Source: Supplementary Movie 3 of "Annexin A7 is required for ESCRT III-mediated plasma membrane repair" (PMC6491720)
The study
The authors wound the plasma membrane of cultured invasive breast cancer cells with a laser or a detergent, and test what the calcium- and phospholipid-binding protein annexin A7 (ANXA7) and the calcium-binding protein ALG-2 do afterwards.

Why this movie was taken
It follows both proteins live in one wounded area. The cells are MCF7-p95ErbB2 human breast cancer cells whose own ANXA7 gene was disrupted by CRISPR (A7-CRISPR), given back full-length ANXA7 tagged with RFP (red) together with ALG-2 tagged with GFP (green); overlap looks yellow to orange. Overexpressed ANXA7-RFP tends to form unspecific aggregates, seen as red puncta. A small region (1–2 µm²) is hit with a pulsed laser in medium containing 2 mM calcium at 37 °C; the wound site is not marked in the two frames seen. Single panel, spinning-disk confocal, 63x objective. The printed clock runs from 0 to 8 min 59 s, roughly 6 s per distinct frame. Imaging normally starts before injury; the exact moment of injury is not stated. Scale bar 3 µm.

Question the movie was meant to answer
After a laser wound, do the distributions of ANXA7 and ALG-2 change, where and when, and what happens to the membrane at the wounded area?

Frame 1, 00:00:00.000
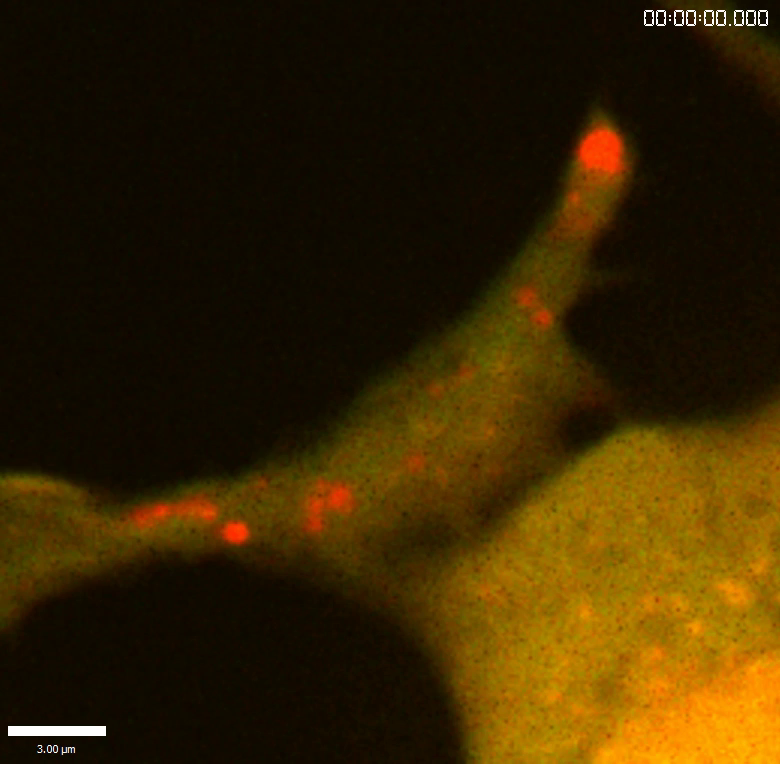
These breast cancer cells keep their two repair candidates, ANXA7-RFP and ALG-2-GFP, mostly dispersed in the cytoplasm, as expected at low resting calcium. Both signals fill the thick cell body and the thin protrusion lying against it without a continuous enriched rim at the plasma membrane. They are dimmer in the protrusion and brightest deep in the cell body, probably largely because of differences in thickness. Whether protrusion and body belong to one cell is not clear yet.

The membrane separates 2 mM external calcium from a cytosol normally near 0.1 µM, so a laser hole should admit a steep, local calcium influx. From other work, calcium lets annexins bind acidic phospholipids such as phosphatidylserine, while calcium-loaded ALG-2 can bind ANXA7's proline-rich N-terminal region. ALG-2 can also recruit ALIX and ESCRT-III, which can cut off damaged membrane. The experiment asks whether the two proteins gather at the wound, together or in sequence, and whether membrane is then shed.

For now, no gap, bleb or local co-accumulation suggests injury. The intense ANXA7 puncta along the protrusion and at its tip show no matching ALG-2 enrichment, so they are probably overexpression aggregates. Fainter spots in the cell body carry a more mixed signal, and their identity is uncertain. This is probably the pre-wound baseline.

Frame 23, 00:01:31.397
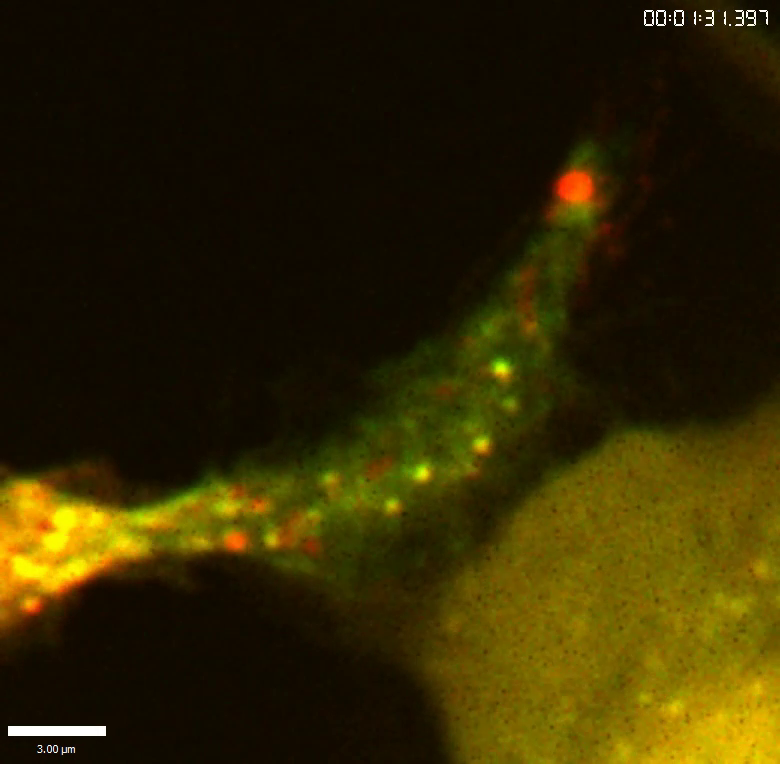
The wounded cell has probably been hit between 12 and 43 s, the longest break in the clock, because both proteins change state across it. By 43 s, ANXA7 and ALG-2 share new puncta throughout the protrusion and the adjacent cell body, as a spreading calcium rise would produce. In other cells, calcium sends ALG-2 to ER exit sites and endolysosomes, so these are probably internal membranes.

The responses then diverge. In the cell body, the puncta largely fade by 91 s, suggesting calcium is being cleared. The lobe beyond the protrusion's narrow neck instead keeps gaining both proteins from 55 s, in merging patches and along its ragged edge. It is the likeliest wound area, though the hole itself is unseen. Meanwhile the mid-protrusion loses diffuse ANXA7, by more than the RFP fading seen in the body, while its ALG-2 does not fall; ANXA7 is perhaps drawn toward the lobe.

The tip retracts about 1 µm, leaving faint ANXA7-positive strands outside: retraction fibres or shed membrane. Given this divergence, the protrusion and the adjacent body are probably two cells, the damaged one continuing out of view beyond the lobe.

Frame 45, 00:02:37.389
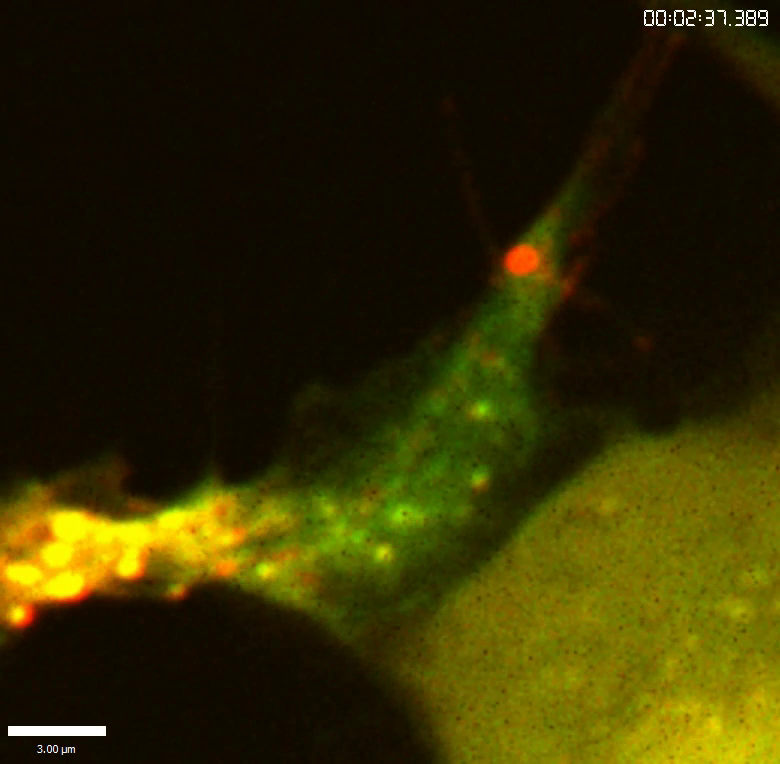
The damaged end is still recruiting both repair proteins, and the zone of joint ANXA7 and ALG-2 accumulation now runs through the neck and about 3 µm into the protrusion. Its front passes an ANXA7 aggregate that barely moves, so the proteins are mainly being captured on new membrane rather than carried in with the cytoplasm. Calcium diffuses much faster than this front of roughly 50 nm/s, so continued calcium leakage or slow membrane clustering is more likely than a single calcium wave.

Within this zone, the patches round up into bodies about 1 µm across, probably clustered or swollen vesicles. One at the edge has an ANXA7-rich rim and could be budding, but it has not detached. ALG-2 remains relatively enriched in the mid-protrusion as ANXA7 spots fade there.

The tip retracts nearly 3 µm, steadily. Its ANXA7-positive strands lengthen and stay attached, so they are most likely retraction fibres, not shed membrane. The cell body stays quiet, strengthening the two-cell reading.

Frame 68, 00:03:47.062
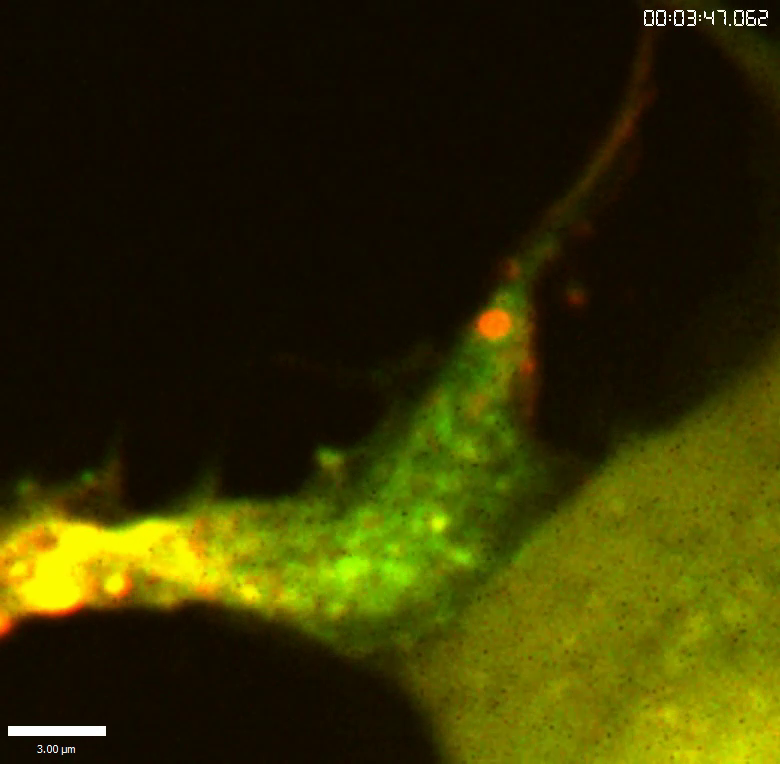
The damaged end is consolidating its membrane: the rounded bodies pack into an almost continuous mass holding both proteins, probably through ANXA7-bridged vesicle clustering. The signal there is near saturation, so fusion cannot be judged. The dense zone's front has nearly stalled, which suggests that calcium leakage is falling, though calcium itself is not measured.

ALG-2 also rises across the mid-protrusion, first at the bend by about 3:05, in dense patches. ANXA7 rises there by a similar fraction, roughly half, so the contracting protrusion is probably concentrating both proteins. The excess of ALG-2 over ANXA7 was mostly established earlier and does not grow here, so it gives no new evidence for ALG-2 binding separately.

The protrusion is still shortening, carrying the tip aggregate about 2 µm toward the lobe. Its thin side sheet withdraws, leaving a small ALG-2-bearing knob on the edge, and ALG-2 dots mark the lobe's spikes. These could be ESCRT trimming sites, but none is seen detaching. One side strand leaves an ANXA7 dot that stays put as the tip moves on, apparently detached, more consistent with retraction debris than wound shedding.

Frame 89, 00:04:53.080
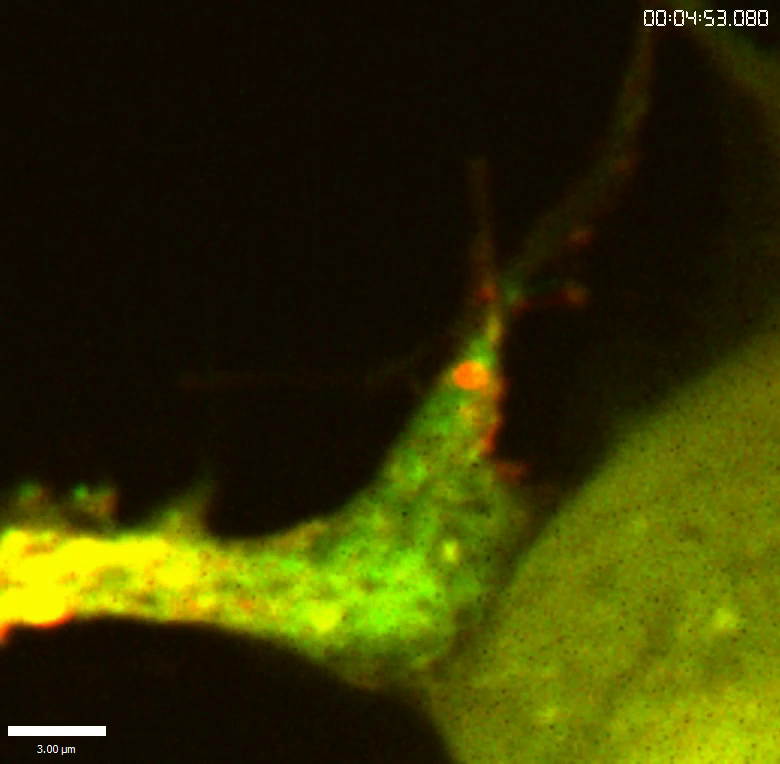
The damaged protrusion is now mostly contracting and compacting membrane it has already marked, rather than recruiting into new territory. The joint ANXA7 and ALG-2 zone advances little, while the last separate rounded body in the neck blends into the mass, fitting continued vesicle clustering, though saturation still hides any fusion. ALG-2's patches at the bend merge into one broad area, but ANXA7 rises there by a similar fraction, so compaction explains most of the gain and the two proteins are no more separated than before. The tip keeps moving inward at about 1.5 µm per minute.

The ALG-2-bearing side knob sinks back into the edge by about 4:11 instead of being cut off, which weakens the ESCRT-trimming idea there. ALG-2 dots on the lobe's spikes persist, without visible release.

ANXA7 collects in beads and short strands along the tip's trailing edge, and a new ANXA7-positive fibre stands out by 4:11. The dot left beside the tip has not followed the retraction. A fast-moving fibre from the tip sweeps across to it at 4:53, but this contact need not be a tether. The neighbouring cell's thin margin starts to creep forward, by roughly 1 µm.

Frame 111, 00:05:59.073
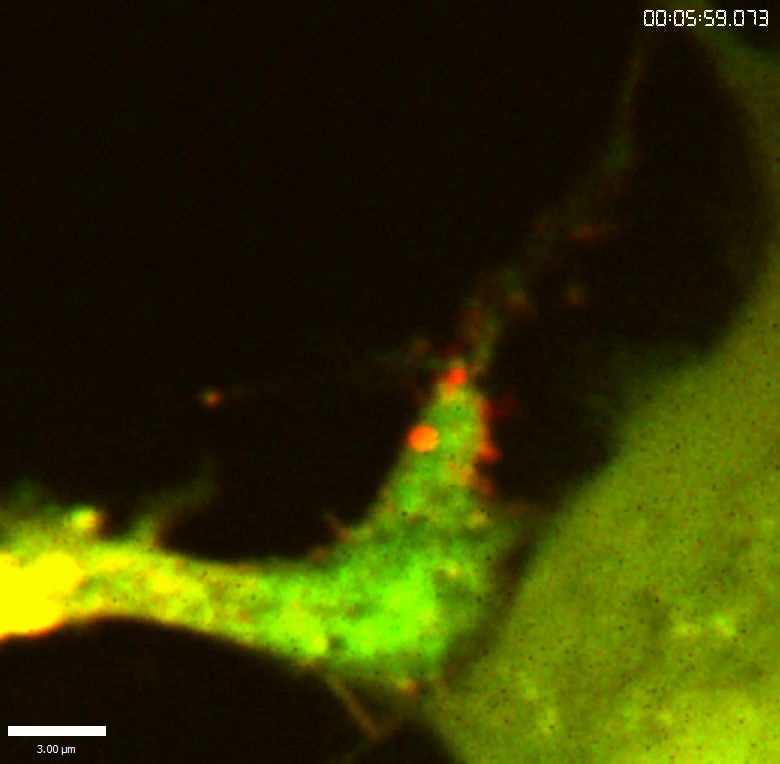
The damaged protrusion is now pulling its marked membrane back toward the lobe. The dense joint ANXA7 and ALG-2 zone held position until about 5:35, then shrank toward the lobe by roughly 3 µm as the neck narrowed. Contraction of the clustered mass is most likely; release as calcium falls could contribute. ALG-2 fills the bend more continuously and extends into the neck. ANXA7 there now stops rising while ALG-2 keeps increasing, so this is more than joint compaction.

The tip aggregate moves inward faster, about 2 µm per minute, while ANXA7-rich beads gather around the tip and its trailing fibres shorten or fade. New fibres on the concave edge and underside suggest local retraction. The dot left beside the tip stays put after the mobile fibre leaves it, so it has probably detached. A second dot condenses by 5:23 at the far end of a side fibre, where that fibre meets another rising from the neck.

ALG-2 dots on the lobe's spikes give way to a brighter spot near the edge, carrying both proteins, without visible shedding. The neighbouring cell's edge advances about another 1 µm, probably spreading, though focal drift could contribute.

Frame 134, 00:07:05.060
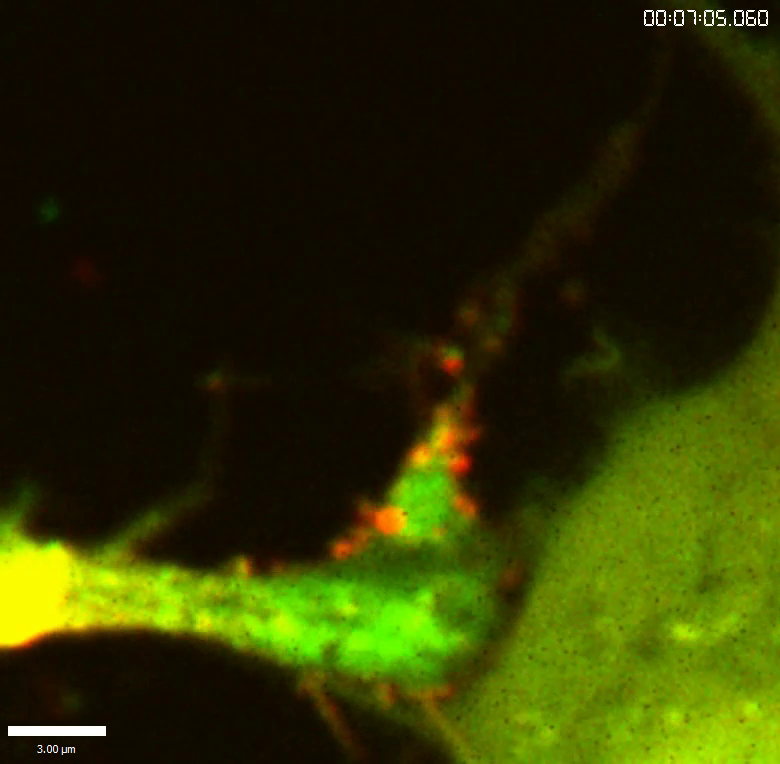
The damaged protrusion is collapsing in a burst, and its surplus surface membrane is probably folding into ANXA7-rich beads. The tip aggregate moves about 2 µm inward between 6:05 and 6:35, then slows almost to a stop. Beads meanwhile line up along the tip and concave edge. The interior keeps its ALG-2 but loses ANXA7, and a dimmer band now separates a tip pocket from the bend. ANXA7 has probably stayed on calcium-exposed surface membrane, with ALG-2 on internal membranes.

The lobe's dense mass absorbs the spot at its edge by about 6:35 and becomes sharply bounded, while joint signal along the neck fades, fitting further compaction.

Mobile particles appear in the medium around the tip from about 6:23, and a bead on a sweeping fibre at 6:29 shows one possible source. Separate ALG-2 and ANXA7 spots could be one drifting vesicle if the channels were exposed sequentially. They raise the case for shedding, but no release is seen. The dot on the side fibre is again met by the bent fibre from the neck, from about 6:17. It had not moved when that fibre swung clear of it, so whether the contact is a tether remains open.

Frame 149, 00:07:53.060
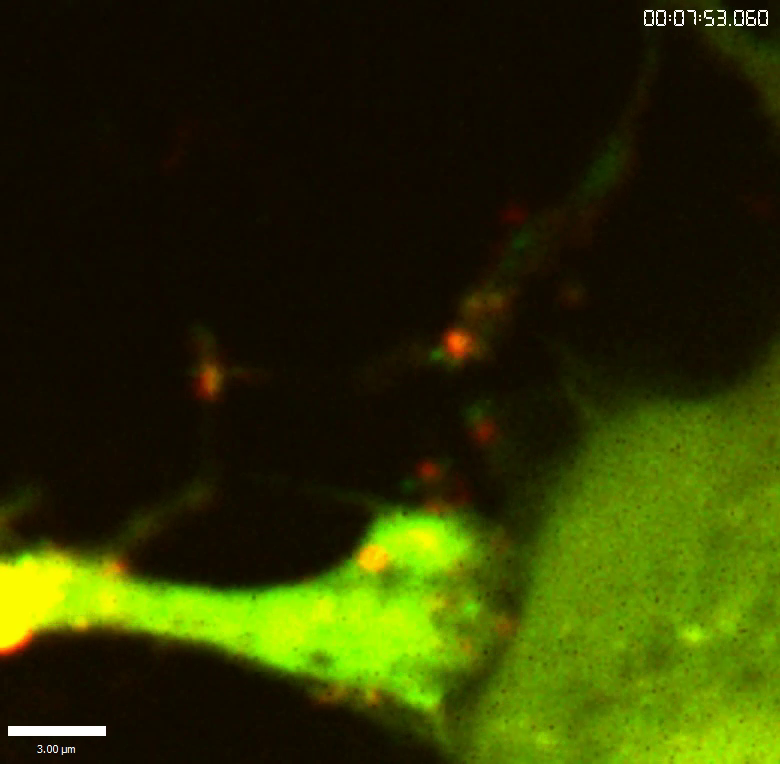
The damaged protrusion abruptly loses the separation between its two proteins, probably because ANXA7 is being released from membranes into the cytosol. Until 7:41 ANXA7 sits mainly in edge beads around an ALG-2-rich interior; by 7:47 the interior gains ANXA7, the granular patches blur, and most concave-edge beads have gone. By 7:53 the dim band between tip pocket and bend has largely filled too. ANXA7 in the bulb has risen by more than a third in 12 s without the outline growing or shrinking, so thickening alone is an unlikely cause, and the lobe's dense mass is starting to shrink, a likely source of inflow. Falling calcium would explain both; another calcium rise is less likely, as the signal smooths rather than clusters.

Meanwhile the ALG-2-rich tip withdraws by almost 2 µm. Its ANXA7-rich trailing beads stretch into a chain that breaks between 7:35 and 7:53, leaving beads outside that probably carry both proteins. This is the clearest membrane loss so far. It could be excision of protein-marked protrusions or tearing of retraction fibres; ESCRT is not labelled and unseen tethers may remain. The side fibre's dot gains both proteins after mobile material reaches it, probably captured debris.

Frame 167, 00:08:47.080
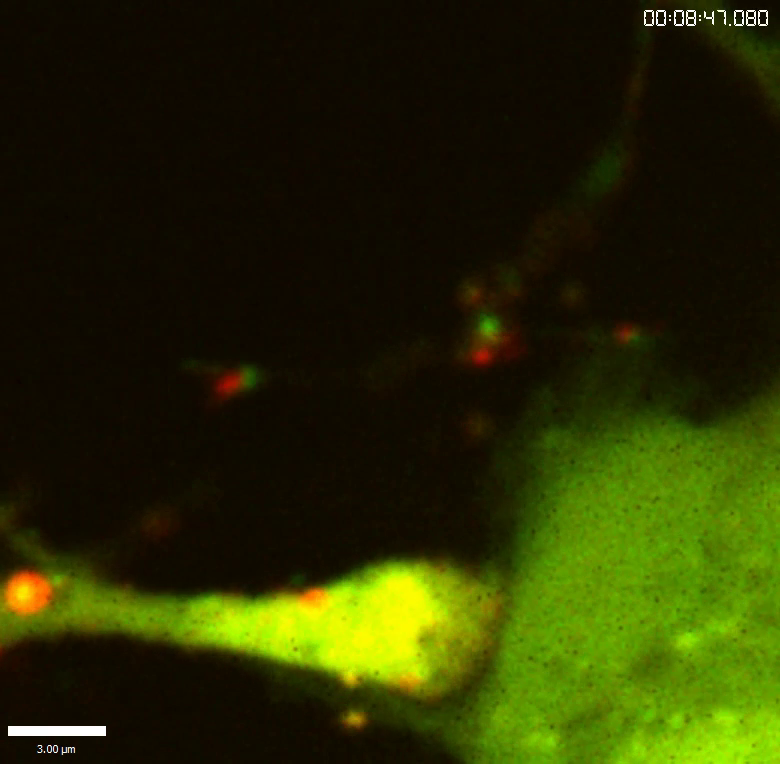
The wound-end mass comes apart while the protrusion rounds into a smooth bulb and its neck thins and dims. Between 7:53 and 8:11 the saturated joint mass shrinks where it lies, leaving a round ANXA7-rich body about 1.4 µm wide in the neck and a smaller one at the lobe's edge. Neighbouring spots in the neck shift only about half a micrometre, so the mass does not simply slide out of view. Release of both proteins as calcium falls after resealing is most likely: in another wounded cell of this study a similar mass loses its ALG-2 in place, leaving ANXA7-rich bodies, as the cytosolic signal rises. Shedding out of the focal plane remains possible, since elsewhere annexin-marked protrusions vanish abruptly when released (PMC13374510).

Inside the bulb, ALG-2-rich patches give way by 8:17 to increasingly uniform overlap, fitting proteins returning to the cytosol, though near-saturated ALG-2 hides its own rise and shrinkage now also concentrates both.

One trailing bead touches the tip at 7:59 and is gone by 8:05, absorbed or drifted away, while others stay outside. The side dot swings about 4 µm and back, its ANXA7/ALG-2 offset following its motion, as sequential exposure of one flexibly held object would give. The neighbouring cell extends a thin sheet roughly 1–2 µm, probably by spreading.

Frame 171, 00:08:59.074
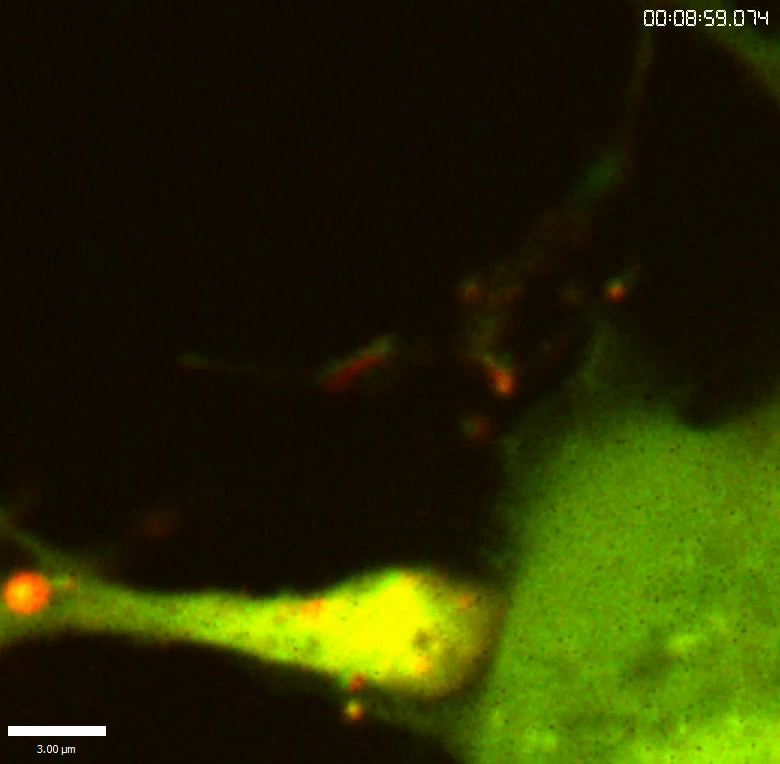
The damaged protrusion ends the movie as a compact bulb in which ANXA7 and ALG-2 overlap almost throughout. Over these 12 s it barely retracts, and its dim end partly fills with both proteins, leaving a small excluded spot, perhaps a vacuole. Near saturation still prevents separating binding from thickening. The original tip aggregate, carried in to where neck meets bulb, flattens into a streak by 8:59, probably merging into the edge or leaving focus; no release is seen. The round ANXA7-rich body in the neck persists.

The side dot swings roughly 3–4 µm, and its two signals smear in different directions at 8:53, then nearly align by 8:59, which supports sequential exposure of one flexibly held object. The trailing beads also shift but remain outside.

Overall, both proteins redistributed within a minute of probable injury, together at the lobe and partly separately along the protrusion, before the dense mass dispersed and they overlapped again. That dispersal fits a return to low calcium, and so resealing, but neither was measured. Membrane remnants were left outside, though ESCRT-driven shedding was not demonstrated.

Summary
A plasma membrane wound lets calcium into the cytosol. From other work, this drives ANXA7 onto acidic phospholipids and lets ALG-2 bind ANXA7 and recruit ESCRT-III through ALIX (PMC10860759). Here both proteins began mostly dispersed, apart from ANXA7 aggregates. Between 12 and 43 s they entered shared puncta in the protrusion and in the adjacent, probably separate, cell body, the likely sign of injury. The cell body's puncta largely faded by 91 s, while from 55 s the lobe beyond the protrusion's neck kept accumulating both proteins. By 2:37 this joint zone had spread about 3 µm into the protrusion as rounded bodies, which packed into a dense mass by 3:47. The mid-protrusion lost ANXA7 relative to ALG-2 by 2:37; both then rose together at the bend until about 4:53, and separated further to 7:35 as ANXA7 beaded along the edge. The protrusion retracted throughout, at about 2.5 µm per minute at first, 1.5 by 4:53 and 4 in a burst from 6:05 to 6:35, leaving fibres and beads outside. From 7:47 the interior suddenly regained ANXA7 and smoothed, and by 8:11 the dense mass had come apart in place, leaving rounded ANXA7-rich bodies.

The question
The movie answers partly. Both distributions change: they are dispersed at 0:00, share puncta by 43 s, and accumulate together in the lobe and neck from 55 s (clear at 2:37). ALG-2 is in relative excess along the mid-protrusion from about 1:31 and most strongly at 7:05 to 7:35; overlap returns at 7:47 to 8:59. Neither protein clearly arrives first, because both change across the same gap in the clock. Membrane is clustered, contracted and partly left outside as beads probably carrying both proteins (7:53, 8:59). The authors' legend reads this as excision and shedding of membrane-containing protrusions; the images fit that, but fibre tearing during retraction would look alike. The late dispersal fits falling calcium after resealing, and the same happens in another wounded cell of the study, though some of the mass could have been shed out of focus. The wound position is inferred, there is no calcium or dye-entry readout, and saturation hides detail, so resealing, ESCRT cutting and ANXA7 dependence remain untested.

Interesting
1. Relative to the neighbouring cell, which controls for RFP bleaching, ALG-2 exceeds ANXA7 in the ALG-2-rich mid-protrusion by about 1.5-fold at 2:37 and nearly 2-fold at 7:23, then returns to par by 7:53. ALG-2 can bind acidic membranes directly when calcium is high (PMC9436306), so it may be held there without ANXA7. Confidence is moderate, because the bend's earlier rise was shared by both proteins. Swapping the tags, adding organelle markers and using ALG-2 mutants that cannot bind calcium would test it.

2. The adjacent cell body shows puncta that fade by 91 s, and in another wounded cell of this study a neighbour also forms passing puncta. Calcium or ATP may have signalled to it, as wounding does to neighbours in kidney epithelial cells through ATP (PMC5769656). Confidence is moderate that it is a separate cell, low on the signal. A membrane marker and calcium sensor, with gap-junction or purinergic blockers, would distinguish the routes.

3. ANXA7-positive beads, probably carrying ALG-2 too, remain on retraction trails. They could be shed damaged membrane, migrasome-like bodies or simple fibre fragments. Confidence is high that remnants are left, low on identity. Tetraspanin-4 labelling, correlative electron microscopy, and ESCRT-III or myosin inhibition would help.

